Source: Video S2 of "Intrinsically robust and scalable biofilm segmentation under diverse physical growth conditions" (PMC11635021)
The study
The authors grow B. subtilis biofilms on agar (solid-air) and submerged in a microfluidic device (solid-liquid), and compare nitrogen stress response gene expression in space and time during biofilm development.

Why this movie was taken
It is part of the basic description of biofilms in the microfluidic device. The strain is NCIB 3610 carrying two reporters. The chamber is 3 mm x 3 mm and 6 µm high, with 3xMSgg medium flowing at 30°C; the biofilm starts from cells held in a cell trap. Three stacked panels show the same region: top, phase contrast (gray); middle, PnasA-yfp (orange), reporting the nitrogen stress response; bottom, Phyperspank-cfp (cyan), fully induced with 1 mM IPTG as a constitutive control. According to the legend, the YFP and CFP panels are overlaid with phase contrast to highlight the biofilm edge. 10x objective, images every 10 min; the printed clock (hours:minutes after cell loading) runs from 30:00 to 54:00. Scale bar 100 µm.

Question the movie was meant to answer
How do the nitrogen stress reporter and the control reporter behave over space and time as the biofilm develops?

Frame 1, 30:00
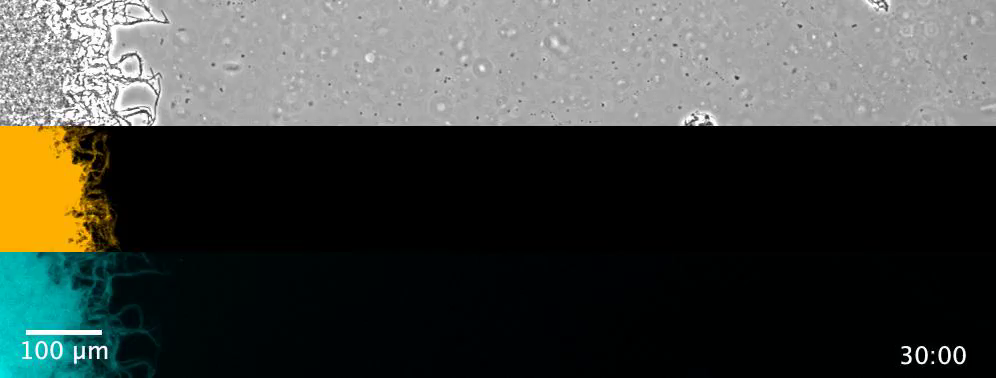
This Bacillus subtilis biofilm is a dense community of cells fed by flowing medium, with chains of still-attached sister cells looping out from its front into open chamber. In a 6 µm gap, growth is largely sideways, so distance from the edge roughly tracks how well cells are supplied, since outer cells consume nutrients before they diffuse inward. MSgg supplies glutamate as nitrogen source, and cells must make glutamine from it and ammonium. From other work, when glutamine is scarce, glutamine synthetase stops sequestering the regulator TnrA, which then activates nasA, needed for nitrate assimilation (PMC4475385). PnasA-yfp therefore reports nitrogen stress, while IPTG-induced Phyperspank-cfp shows where cells are and can express protein.

At 30 h the response is already on and spatially uneven. The packed interior expresses PnasA-yfp so strongly that the display is saturated, hiding any gradient there. The signal breaks up at the fringe and is undetectable in the outermost chains, roughly the last 60–70 µm, although CFP traces those same loops to near their tips. Thin chains look dimmer in both reporters, but the missing YFP suggests outer cells are less nitrogen-stressed. The movie will test whether this pattern persists as the biofilm expands; ahead lies mostly empty chamber with a few small clumps.

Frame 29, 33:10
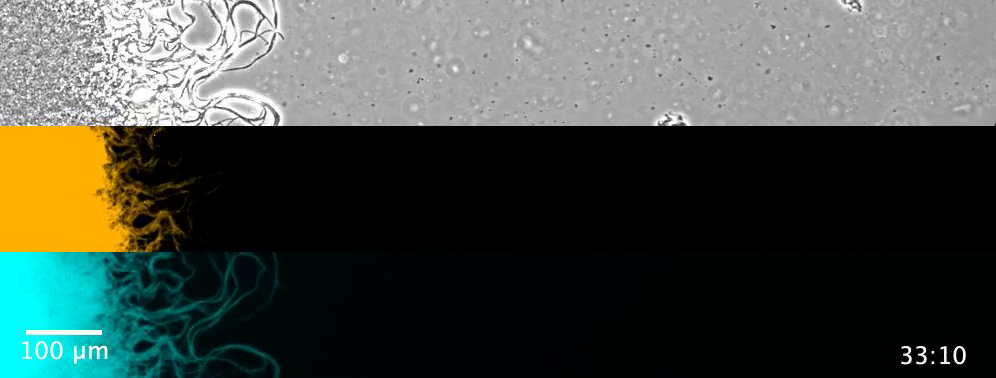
The biofilm expands by growth, and the nitrogen stress response follows behind the front without reaching it. Cells dividing along tethered chains lengthen them until they buckle, so the chains loop, fold back and gather into bundles that later fill in. Corrected for field drift, the outermost loops advance about 190 µm in just over 3 h, but the densely packed edge only about 75 µm, so the fringe widens.

PnasA-yfp now marks bundles farther out, yet fades about 80–120 µm short of the tips, where CFP still traces the loops. Probably cells switch nasA on as newer growth outside them intercepts nutrients, although stressed cells may also be pushed outward, and thickening bundles make weak YFP easier to detect.

CFP brightens in the interior to display saturation. Since IPTG should hold its promoter constant, this suggests denser packing or slower growth that dilutes stable protein less; either would also raise YFP, so interior brightness alone does not measure stress.

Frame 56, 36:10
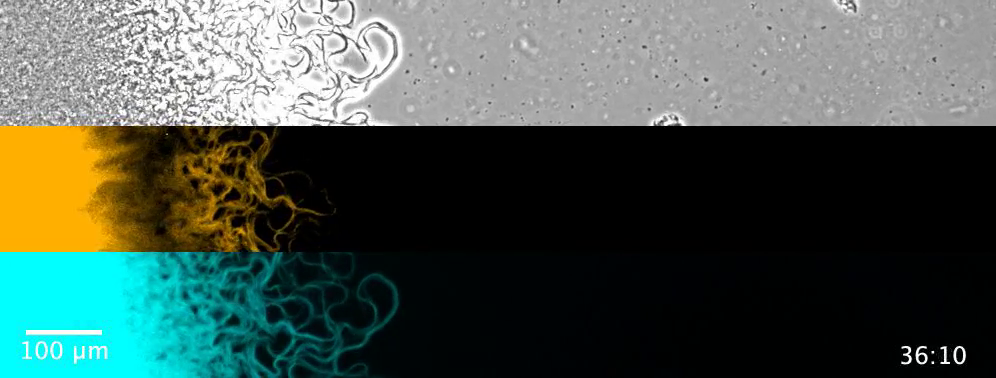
The nitrogen stress response has become non-monotonic with depth: a strongly expressing interior, a dim band roughly 100 µm wide, then a belt of bright PnasA-yfp bundles. CFP brightens in the dim band, so cells are abundant there, and shared dilution or lower density cannot explain the weak YFP. nasA has probably gone quiet there, with growth diluting existing YFP. This corrects my simpler picture of stress rising steadily inward.

The saturated interior edge stays nearly fixed while recognisable bright bundles shift outward by tens of micrometres, and from about 34:40 dim cells fill the space behind them. Growth behind the bundles therefore carries stressed cells outward, though their brightening suggests continued expression too. The outermost loops advance about 160 µm, still without detectable YFP at the tips.

Ammonium or glutamine released nearby could relieve the middle band. Alternatively, cells may cycle the response: in agar-grown B. subtilis biofilms, an oscillating stress response leaves concentric rings. One band cannot distinguish these.

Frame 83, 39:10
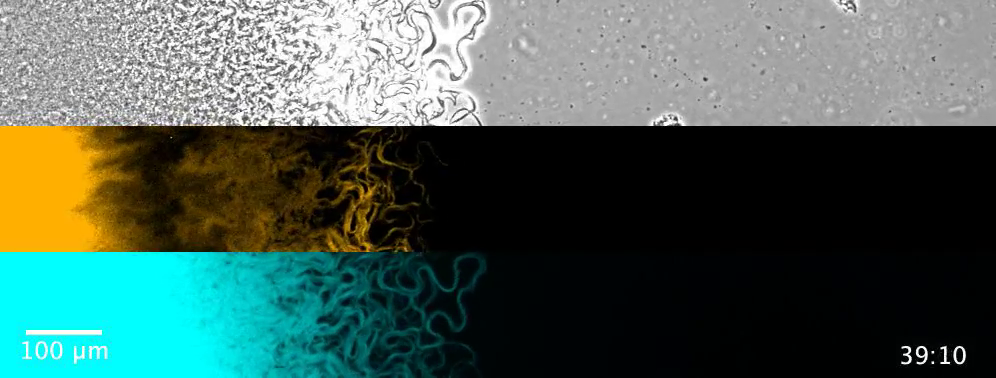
A second pulse of nitrogen stress begins in the newest growth while the first belt settles where it is. The first belt, about 190 µm wide, changes from bright PnasA-yfp bundles into a dimmer, nearly even sheet; its inner cells move only 5–25 µm in 3 h. CFP rises there at the same time, so cells are filling the gaps while YFP per cell falls. Probably nasA has slowed or shut off, and growth dilutes YFP and mixes weakly expressing cells among stressed ones.

The bright bundles now near the front are not a piece of that belt. Followed back in time, they were loops with little or no YFP at 36:10, which brighten from about 37:30 while moving some 50 µm outward. Their CFP rises too, but only about twofold, so nasA induction is the likely cause. Between them and the sheet, a patchy, darker zone appears from about 38:10 in cells that show only a weak, brief rise in YFP. CFP marks cells throughout it, and the first dim band still persists beside the saturated interior. A second onset outside a settling belt favours a cycling response near the edge leaving a spatial record, though a single repeat cannot prove it.

The outermost loops advance about 120 µm, less than before, with tips still lacking detectable YFP.

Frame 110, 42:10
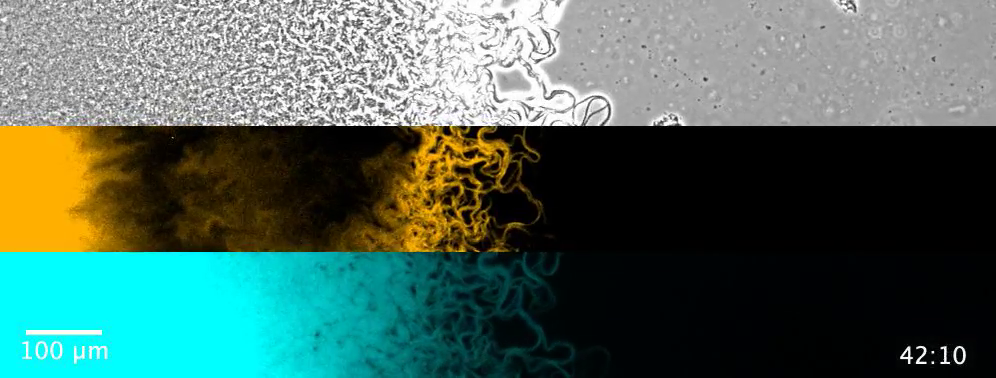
The nitrogen stress response is strengthening at the front, a clear pulse in the newest part of the biofilm. PnasA-yfp brightens steadily in the bundles, rising about fivefold in some that can be followed, while their CFP rises only about 1.6-fold and they move 50–60 µm outward. Induction of nasA explains this better than packing or slower dilution, which would raise both reporters alike. YFP also appears in loops that lacked it: by 42:10 it nearly reaches the tips in one part of the front, though the longest loop, about 80 µm farther out, still lacks detectable signal. The outermost loops gain about 115–170 µm.

Behind the pulse, bundles merge into a hazy, weaker sheet as CFP-bearing cells fill the gaps, and the second quiet zone widens, though unevenly along the front. In the older stressed sheet, now 350–450 µm behind the front, cells have essentially stopped moving, by under 3 µm in 3 h across most of it. Its YFP still fades as its CFP rises, so these cells keep making protein with nasA probably low, but sideways growth cannot be thinning the YFP much; slow loss or bleaching may contribute. A second strong pulse supports cycling, but the fading means any band it leaves may not last. A stress zone simply following the front remains possible.

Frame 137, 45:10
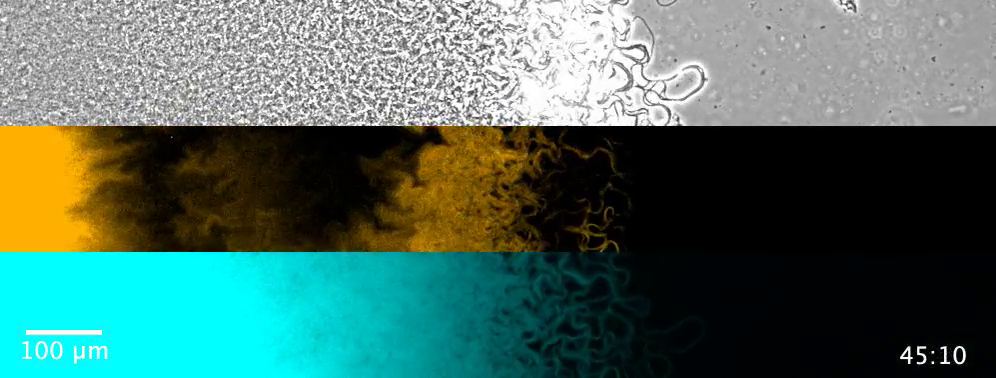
The pulse of nitrogen stress is settling into a fixed band instead of following the front. The PnasA-yfp bundles lose brightness from about 43:40 and merge into an even sheet about 150 µm wide, as dividing cells fill the gaps and CFP rises. Its rear border stays nearly in place, shifting less than 10 µm, and sharpens against the second quiet zone, while cells in its outer half still move about 20–40 µm outward and the outermost loops advance about 130 µm. Growth seems to be concentrated in and beyond the band, leaving its inner margin behind.

Outside the band, CFP shows plentiful new bundles, yet only scattered strands carry YFP, so a weakly expressing zone opens in young growth. Probably nasA induction has eased at the front and growth dilutes the YFP already made: chains just outside the band lose YFP while their CFP holds steady or rises. This weakens the idea of a stress zone simply following the front and strengthens the cycling one. The YFP-positive strands near the outer edge by 45:10 are of two kinds. One long strand is a stretched remnant of the pulse, dimmer than at 42:40, whereas other loops showed no YFP until about 44:40 and are only now switching nasA on, perhaps the start of another pulse.

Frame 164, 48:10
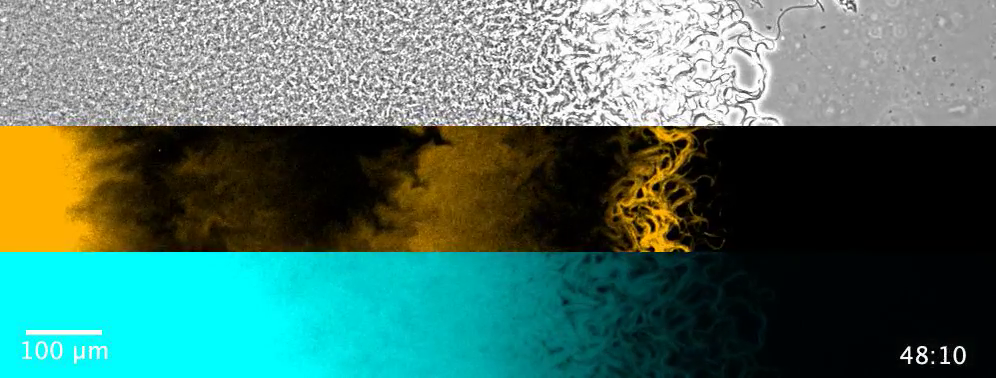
The newest growth fires another pulse of nitrogen stress. The faint strands of 45:10 included remnants of the last pulse, but loops that were newly switching on join them and lead the rise. PnasA-yfp climbs steadily in those bundles, about tenfold in some that can be followed, while their CFP less than doubles, as expected from nasA induction. The bundles ride outward about 50–80 µm with the expanding fringe and fold together into a dense, bright network. The outer 80 µm or so of loops still carries CFP without detectable YFP.

Behind them, a third quiet zone, about 70 µm wide, clears of YFP as CFP-bearing cells fill it. The previous band keeps its inner border but dims as its CFP rises. Dilution fits its outer part, where cells still move outward, but its inner part is now motionless, so slow loss of YFP or bleaching may add to the fading there.

Pulses peaking near 35–36, 42–43 and 48 h suggest a period of about 6–7 h, strongly favouring cycling over a stress zone that simply follows the front. Delayed negative feedback through glutamine, glutamine synthetase and TnrA could drive it, though nutrient levels that themselves oscillate remain possible.

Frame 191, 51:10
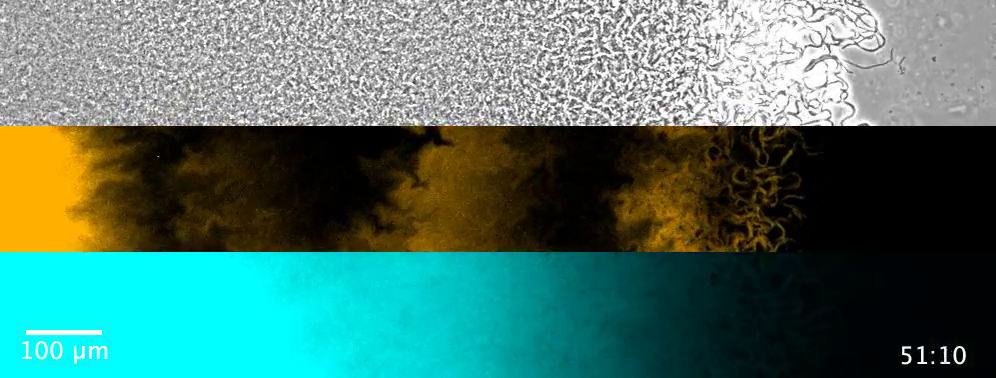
The third pulse of nitrogen stress is settling into another stationary band. From about 49:10 PnasA-yfp in the bright bundles falls, and by 50:10 they merge into an even sheet roughly 110–130 µm wide as dividing cells fill the gaps. CFP there becomes smoother without a comparable drop, so YFP per cell falls, probably because nasA has eased and growth dilutes the protein; bundles in this sheet still move about 30–50 µm outward. The band's inner border shifts far less while the outermost loops advance about 130 µm, again placing expansion within and beyond it. Cells more than about 300 µm behind the front barely move at all.

In the newer loops outside the band, YFP becomes clear by about 50:10 but does not build strongly. CFP is unusually faint in this fringe. The front is not advancing faster than before, so faster growth is a weak explanation, and uneven illumination toward this end of the chamber is as likely. CFP is therefore a poor yardstick for how strongly these particular loops express nasA. The outer 90 µm or so still lacks detectable YFP.

This resembles 45:10, three hours after the previous pulse. A 6–7 h cycle predicts a new pulse at the front near 54–55 h; steady dimming would count against it.

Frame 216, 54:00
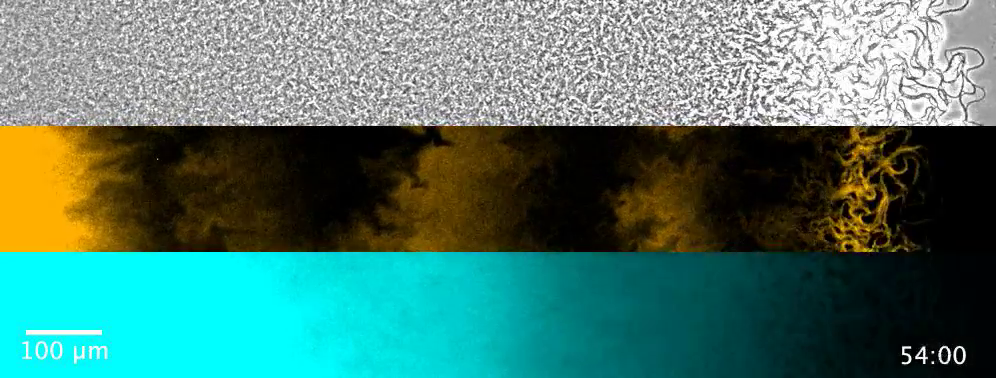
The front fires a fourth pulse of nitrogen stress, in cells different from those that glowed weakly at 51:10. The inner weak bundles dim or stay weak as cells pack around them. Loops just outside, with little or no YFP at 51:10, brighten from about 52:00 and steeply to 54:00. There YFP rises about five- to eightfold and CFP about 1.5-fold, so nasA induction is the best explanation. These loops ride outward about 75 µm, while the outermost 80 µm or so still lacks detectable YFP. The signal is still climbing, at a level the third pulse reached near 47:00, so the peak should lie ahead and this interval is nearer 7 h than 6.

Behind them a fourth quiet zone clears, still patchy, although CFP and phase contrast show it packed with cells. The previous band keeps its inner border but dims. Its inner cells no longer move, so dilution by sideways growth can act only in its outer part. The last two bands and the new pulse begin about 300 µm apart, close to the distance the front covers in one cycle.

So a rhythm in growing edge cells, recorded as they are left behind, fits best: a clock-and-wavefront arrangement, as proposed for agar biofilms. The reporters cannot show whether TnrA feedback or fluctuating nutrients drive it.

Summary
*B. subtilis* cells at the fed edge divide in tethered chains that lengthen, loop and fill in, carrying the front roughly 1.2 mm in 24 h. From other work, low glutamine frees TnrA to activate nasA (PMC4475385), so PnasA-yfp reports nitrogen stress. At 30:00 the interior already expresses it to display saturation; that zone extends about 80 µm until 34:00, then stays put or recedes slightly. Newer growth behaves differently. Just behind the front, YFP rises strongly to peaks near 35–36, 42–43 and 48 h, and is climbing again at 54 h. After the first, each pulse starts mainly in young loops that had little or no YFP, not by the previous stressed zone moving forward. Within about 3 h of each of the first three pulses, the bundles merge into a dimmer sheet that stays put, because cells more than about 300 µm behind the front no longer move. Successive stressed bands are therefore left about 300 µm apart, close to the distance grown in one 6–7 h cycle. CFP-bearing cells fill the dark zones between them. Growth probably dilutes YFP in the moving zone once nasA eases. Clock-and-wavefront patterning fits best, although the driver of the clock remains unidentified.

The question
The nitrogen stress reporter pulses in time near the growing edge and leaves stationary bands in space, whereas the constitutive control does neither. The movie shows this clearly for this strip. Pulses are strong at 36:10, 42:10 and 48:10 and still rising at 54:00, with weak-YFP fringes at 45:10 and 51:10. In chains followed through the second to fourth pulses, YFP typically rises at least fivefold while CFP about doubles at most. The 54:00 frame shows the record: a saturated interior, three older bands and a new pulse. CFP brightens as cells pack together and falls smoothly toward the edge, without matching bands. The front keeps advancing throughout, without the growth pauses described for glutamate-limited flow-cell biofilms (PMC12694845). The answer is only partial for amplitude and mechanism: both reporters saturate in the interior, and the fourth peak is probably incomplete.

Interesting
1. Older bands become motionless, and their ragged borders almost match between 48:10 and 54:00. The oldest keeps a steady brightness from about 46 h and remains visible about 18 h after its pulse. Outward growth there has stopped, preserving YFP (confident). Yet the second band loses about a quarter of its YFP between 48 and 54 h without moving, which sideways dilution cannot explain; turnover or bleaching might. Imaging untouched fields less often, and a short-lived PnasA reporter, would separate these from continuing expression.

2. The outermost 60–100 µm usually lacks detectable YFP, even during pulses. These cells may be well supplied, or YFP may lag behind induction or be diluted by fast growth (moderately confident that a real difference exists, unsure why). nasA RNA imaging and single-cell YFP/CFP ratios, with glutamine or ammonium added, would test this.

3. The fringe's CFP weakens over the movie, most clearly from 45 h, despite constant IPTG. The front does not speed up, and light in the empty chamber already falls toward this end at 30:00, so uneven illumination may explain much of it, though YFP pulses do not weaken alike (low confidence). Flat-field correction, moving the front within the field and measuring division rates would distinguish the causes.

